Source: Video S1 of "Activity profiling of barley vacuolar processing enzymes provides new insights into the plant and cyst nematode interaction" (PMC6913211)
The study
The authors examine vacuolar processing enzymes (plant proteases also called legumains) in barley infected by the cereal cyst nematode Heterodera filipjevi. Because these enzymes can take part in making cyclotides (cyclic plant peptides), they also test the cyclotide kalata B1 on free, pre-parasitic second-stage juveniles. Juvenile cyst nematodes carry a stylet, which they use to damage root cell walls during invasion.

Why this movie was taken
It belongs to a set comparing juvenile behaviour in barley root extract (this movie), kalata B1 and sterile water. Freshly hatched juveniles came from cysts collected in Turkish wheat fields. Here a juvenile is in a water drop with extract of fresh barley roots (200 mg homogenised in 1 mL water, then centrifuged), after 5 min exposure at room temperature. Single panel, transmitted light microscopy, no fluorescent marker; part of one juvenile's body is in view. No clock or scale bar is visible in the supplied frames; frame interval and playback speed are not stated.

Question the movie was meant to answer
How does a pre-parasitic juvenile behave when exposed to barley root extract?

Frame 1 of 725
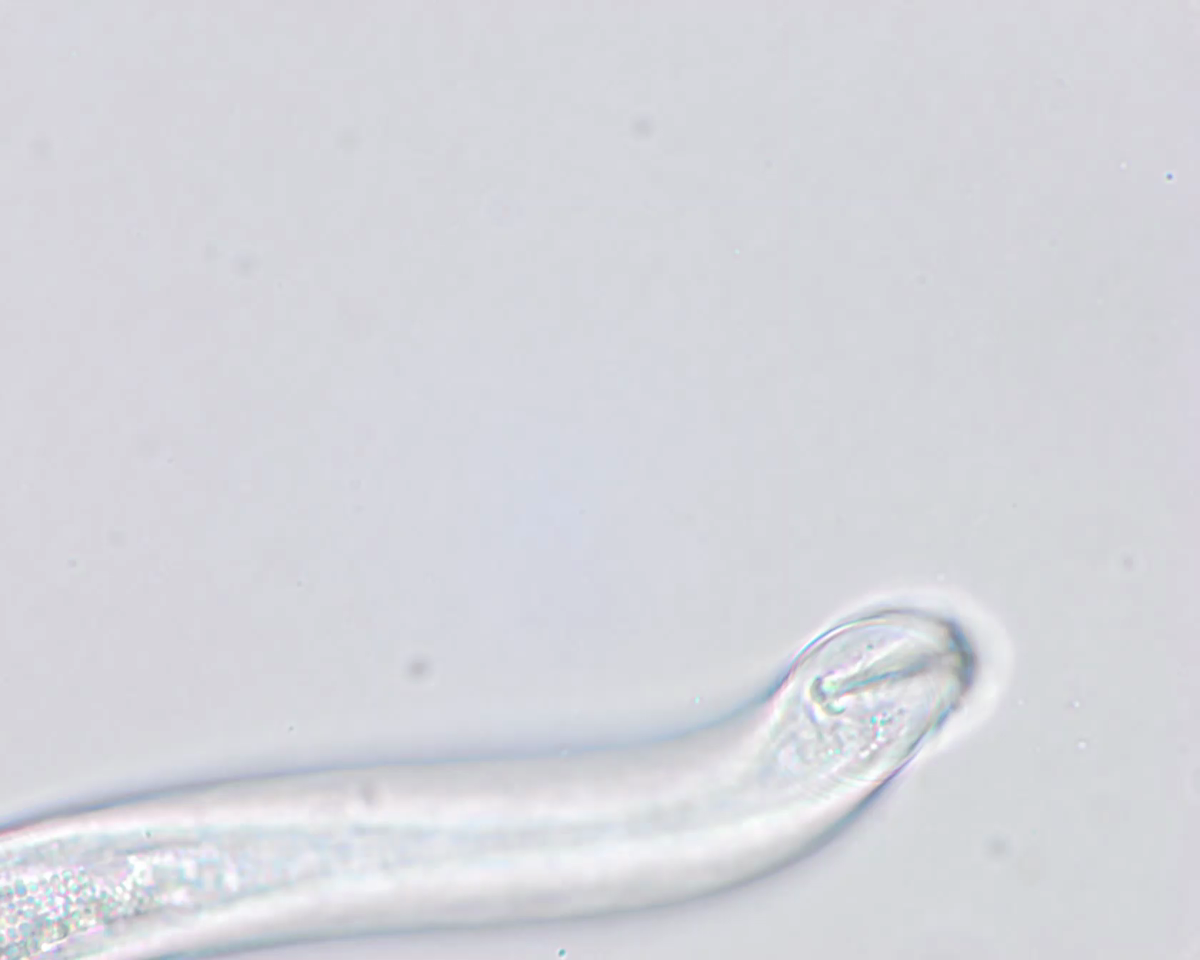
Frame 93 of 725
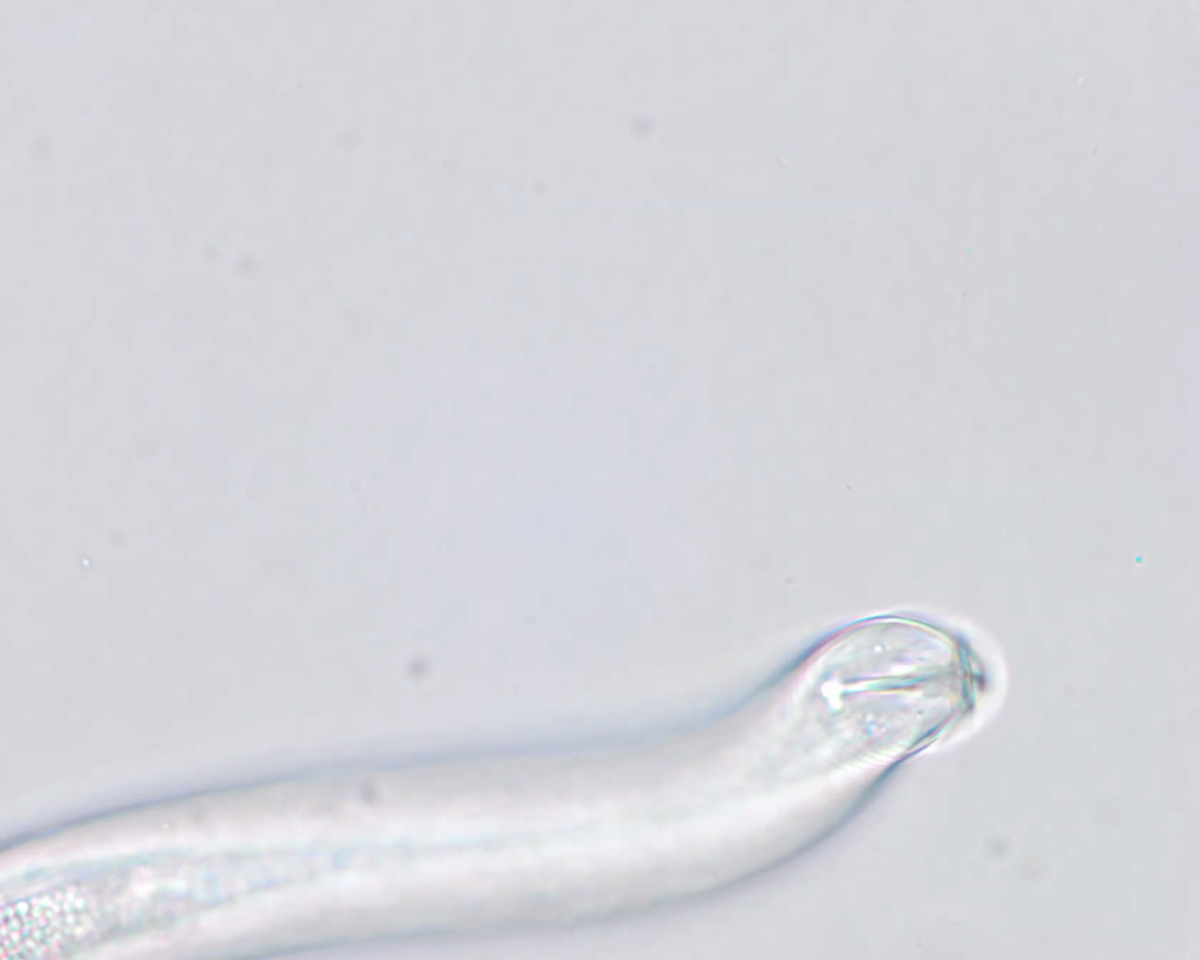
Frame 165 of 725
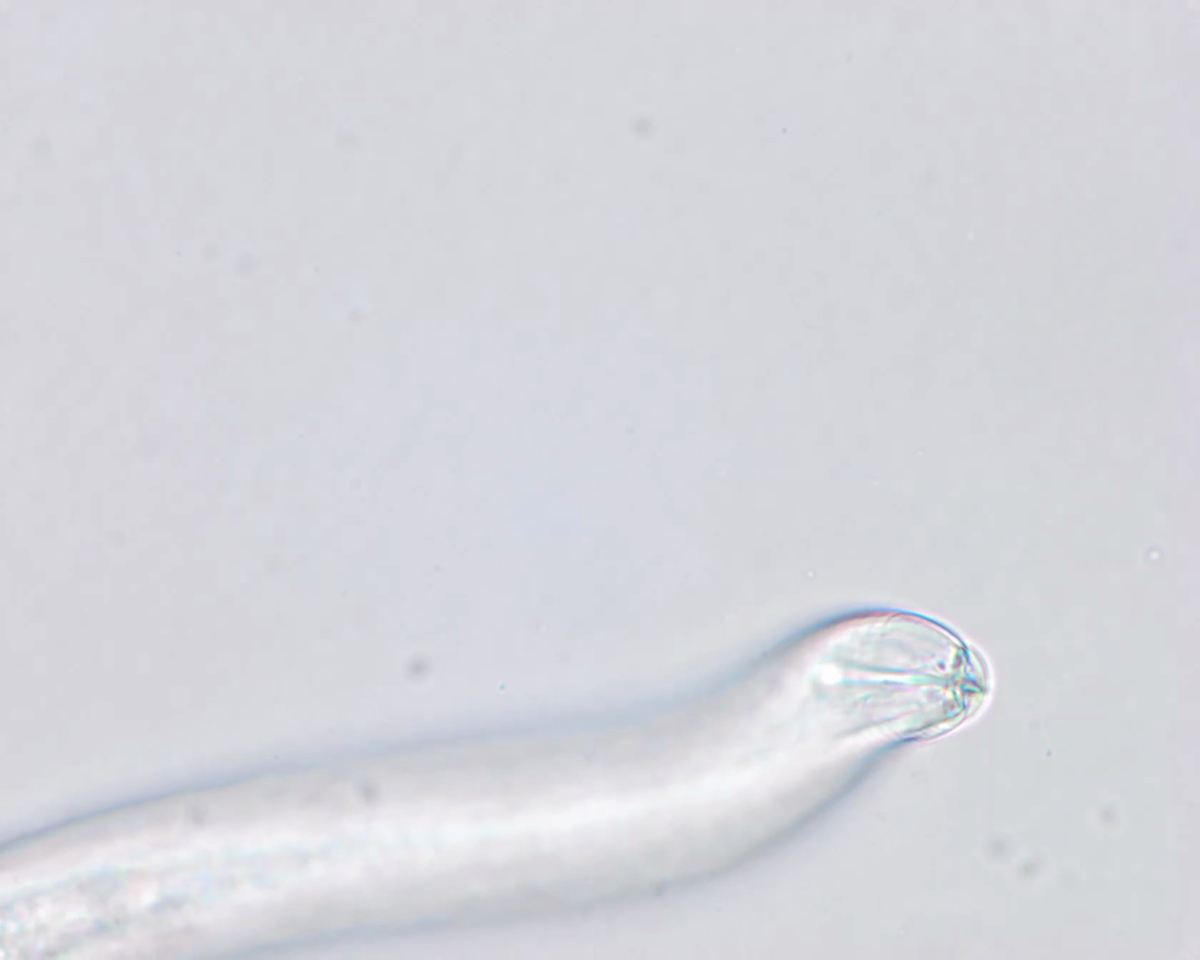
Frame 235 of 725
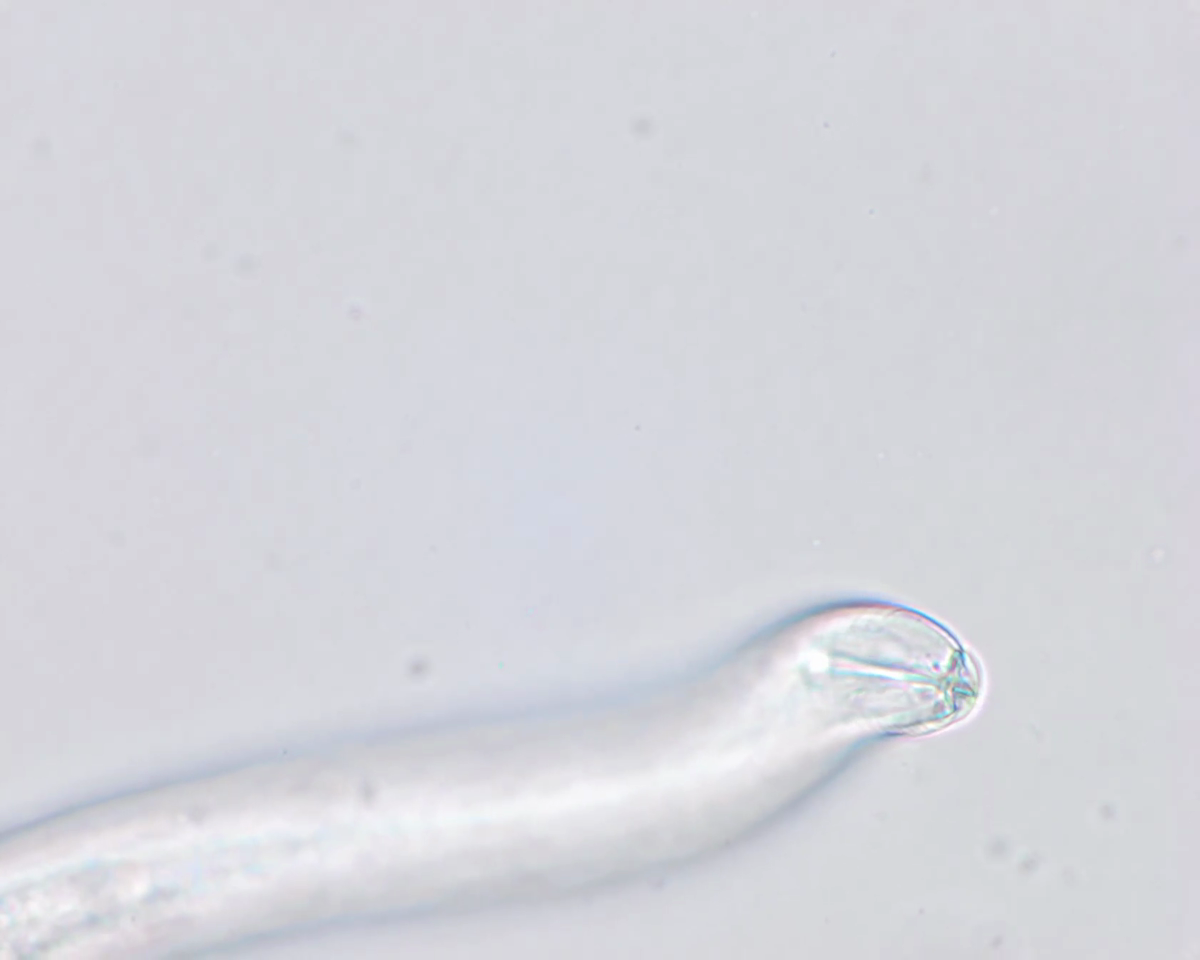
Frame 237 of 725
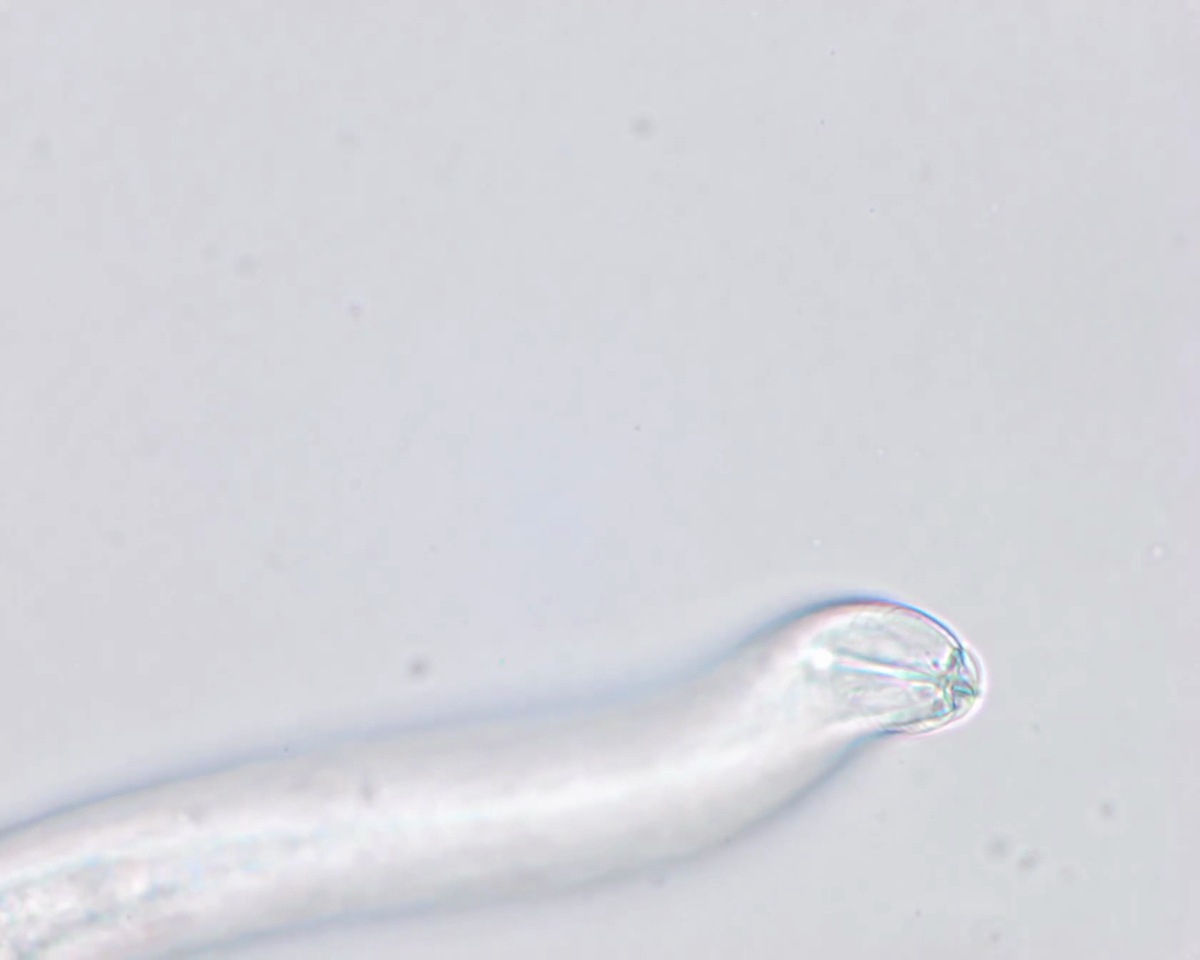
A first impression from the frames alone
Regular, shallow stylet thrusting without a root or any solid target. Seen: knobs advance by about a tenth of the knob-to-lip distance and return about every 12 frames, for about 29 strokes; once the lips are in focus the tip emerges with the knobs. Established: rhythmic thrusting in another cyst nematode (Globodera pallida) is serotonin-driven and needed for root entry. Inference: soluble barley compounds may release the probing programme before contact. My earlier review of the companion water and kalata B1 movies, at sparse sampling, found no protruded tip. With one animal per condition, spontaneous thrusting remains possible. Each cycle holds only about four distinct images, so the apparent rhythm could also be an alias of faster thrusting.

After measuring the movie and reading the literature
Worm thrusts its stylet in root extract
In barley root extract, with no root in view, one young cyst nematode pushed its mouth spear in and out 28 times at a fairly even pace, then nearly stopped; the source paper made the movie to show this and already reports it.

What cannot be settled comes first: there is one animal per condition, no view before exposure and no stated playback speed, so the cause of the thrusting and its rate in seconds are untested.

A cyst nematode juvenile enters a root by thrusting its stylet, a hollow spear moved by muscles at its basal knobs. Here one juvenile in barley root extract thrusts with no root in view.

The observation holds. Knobs and lip framework were tracked separately, with repeated frames removed. Between frames 1 and 343 the knobs advance 28 times, on average every 12.0 frames (range 8-18), by about 9% of the knob-to-lip distance. The rhythm exceeds a shuffled control, though it slows through the bout and its whole-bout spectral peak is weak. In 69 images with the lips in focus, the tip signal follows the knobs (r = 0.98), with no overlap between 17 protracted and 29 retracted images; the tip is also visible by eye. Head movement or focus does not explain this.

Only about four images cover a stroke. Exposure is long, since movement smears the knob to 59 px in frame 349, while during thrusting the knob stays near 24 by 17 px. That makes faster, aliased thrusting unlikely, but the blob is elongated and one width test was uninformative.

The companion movies agree with the authors. Water shows no stroke in 439 of 515 sampled images; fast residual movement is 0.06-0.33% against 2.9-3.7% for extract sampled equally coarsely. Slow drift and one 1.7% dip in water are best read as tilt or focus. Kalata B1 gives 15 slow strokes in 1,000 frames, so thrusting is not unique to root extract.

Against a simple extract effect, the even bout ends near a stage or fluid movement, and only three strokes follow in frames 369-667, still in extract; one is slower and about twice as deep.

The best explanation is normal probing released by root extract, about 65% likely. A spontaneous bout remains possible, and small particles might contribute. That the active material is soluble is inferred from centrifugation; serotonin was not tested.

None of this is new in kind. The paper prepared the extract to induce thrusting and reports that it did, with slower, rarer movement in kalata B1 and none in water. Exudate-evoked thrusting without a root was measured in Meloidogyne incognita, and serotonin-evoked thrusting in Globodera pallida. Only the stroke measurements for this clip are added.

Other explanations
1. Spontaneous bout in one animal, about 25%. For: thrusting nearly stops; 11% of M. incognita juveniles respond in water. Against: 0 strokes in 439 of 515 water images; authors' statement. Water is not perfectly still: the distance drifts by up to about 5%, and one dip of about 2 px in 120 (1.7%) appears at kept indices 83-88. It is smaller than any counted kalata stroke (3.2 px or more) and I read it as tilt or focus, which is not proven.
2. Small insoluble fragments acting mechanically, about 10%. For: debris in view; border cells and cellulose cause thrusting in M. graminicola. Against: extract centrifuged at 16,000 g; nothing touches the lips in frames viewed.
3. The even rhythm is an alias of faster thrusting, about 10%; this changes the pace, not the existence or cause. For: four images per stroke; the knob blob is elongated (median 24 by 17 px, ratio 1.38), with its direction not measured, so some blur is possible. Against: frame 349 smears the knob to 59 px, so exposure is long, and thrusting fast enough to alias should blur every image along the stylet. The line-profile width test did not discriminate. A high-speed recording is needed.
4. Focus, tilt or head movement mimicking strokes, under 2%. Against: smooth lip track while the knob moves, tip in step.

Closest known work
PMC6913211 (source, opened): same movie, same claim; no stroke measurements found.
PMC3625231 (opened), nearest other paper: sterile Arabidopsis root exudate induces thrusting in M. incognita juveniles without a root (66%, 8.5 pulses per 30 s; water 11%, 1.3). It cites mustard exudate inducing H. schachtii stylet movement (cited paper not opened). Differs in species and in using exudate, not homogenate.
PMC7556481 (opened): rhythmic, serotonin-driven thrusting in G. pallida, 54-58 per min in 10 mM serotonin. Differs: drug-evoked.
PMC13685373 (opened): rice border cells and polysaccharides induce thrusting in M. graminicola; no activity in water. Its authors single out border cells among the root fractions, which weighs against assuming a soluble cue. Differs in species.
PMC8791010 (opened for 'thrust', no match).
Left as new: only the numbers for this one clip (count, frame interval, depth, tip timing).

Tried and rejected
First tracking run ran out of memory; repeated on a crop. Repeated frames removed. Whole-bout periodogram weak (0.23) because the period drifts. Knob width by line profile did not discriminate because the shaft is included; blob shape used instead, and it is not decisive. Later kalata B1 tracking drifted and is not used for counts. Water indices 0-15, 283-304, 363-366 and 481-514 were not tracked. Tip protrusion was not measured in water or kalata B1, so the first reader's 'no protruded tip' there is neither confirmed nor refuted; knob strokes in kalata B1 are clear.

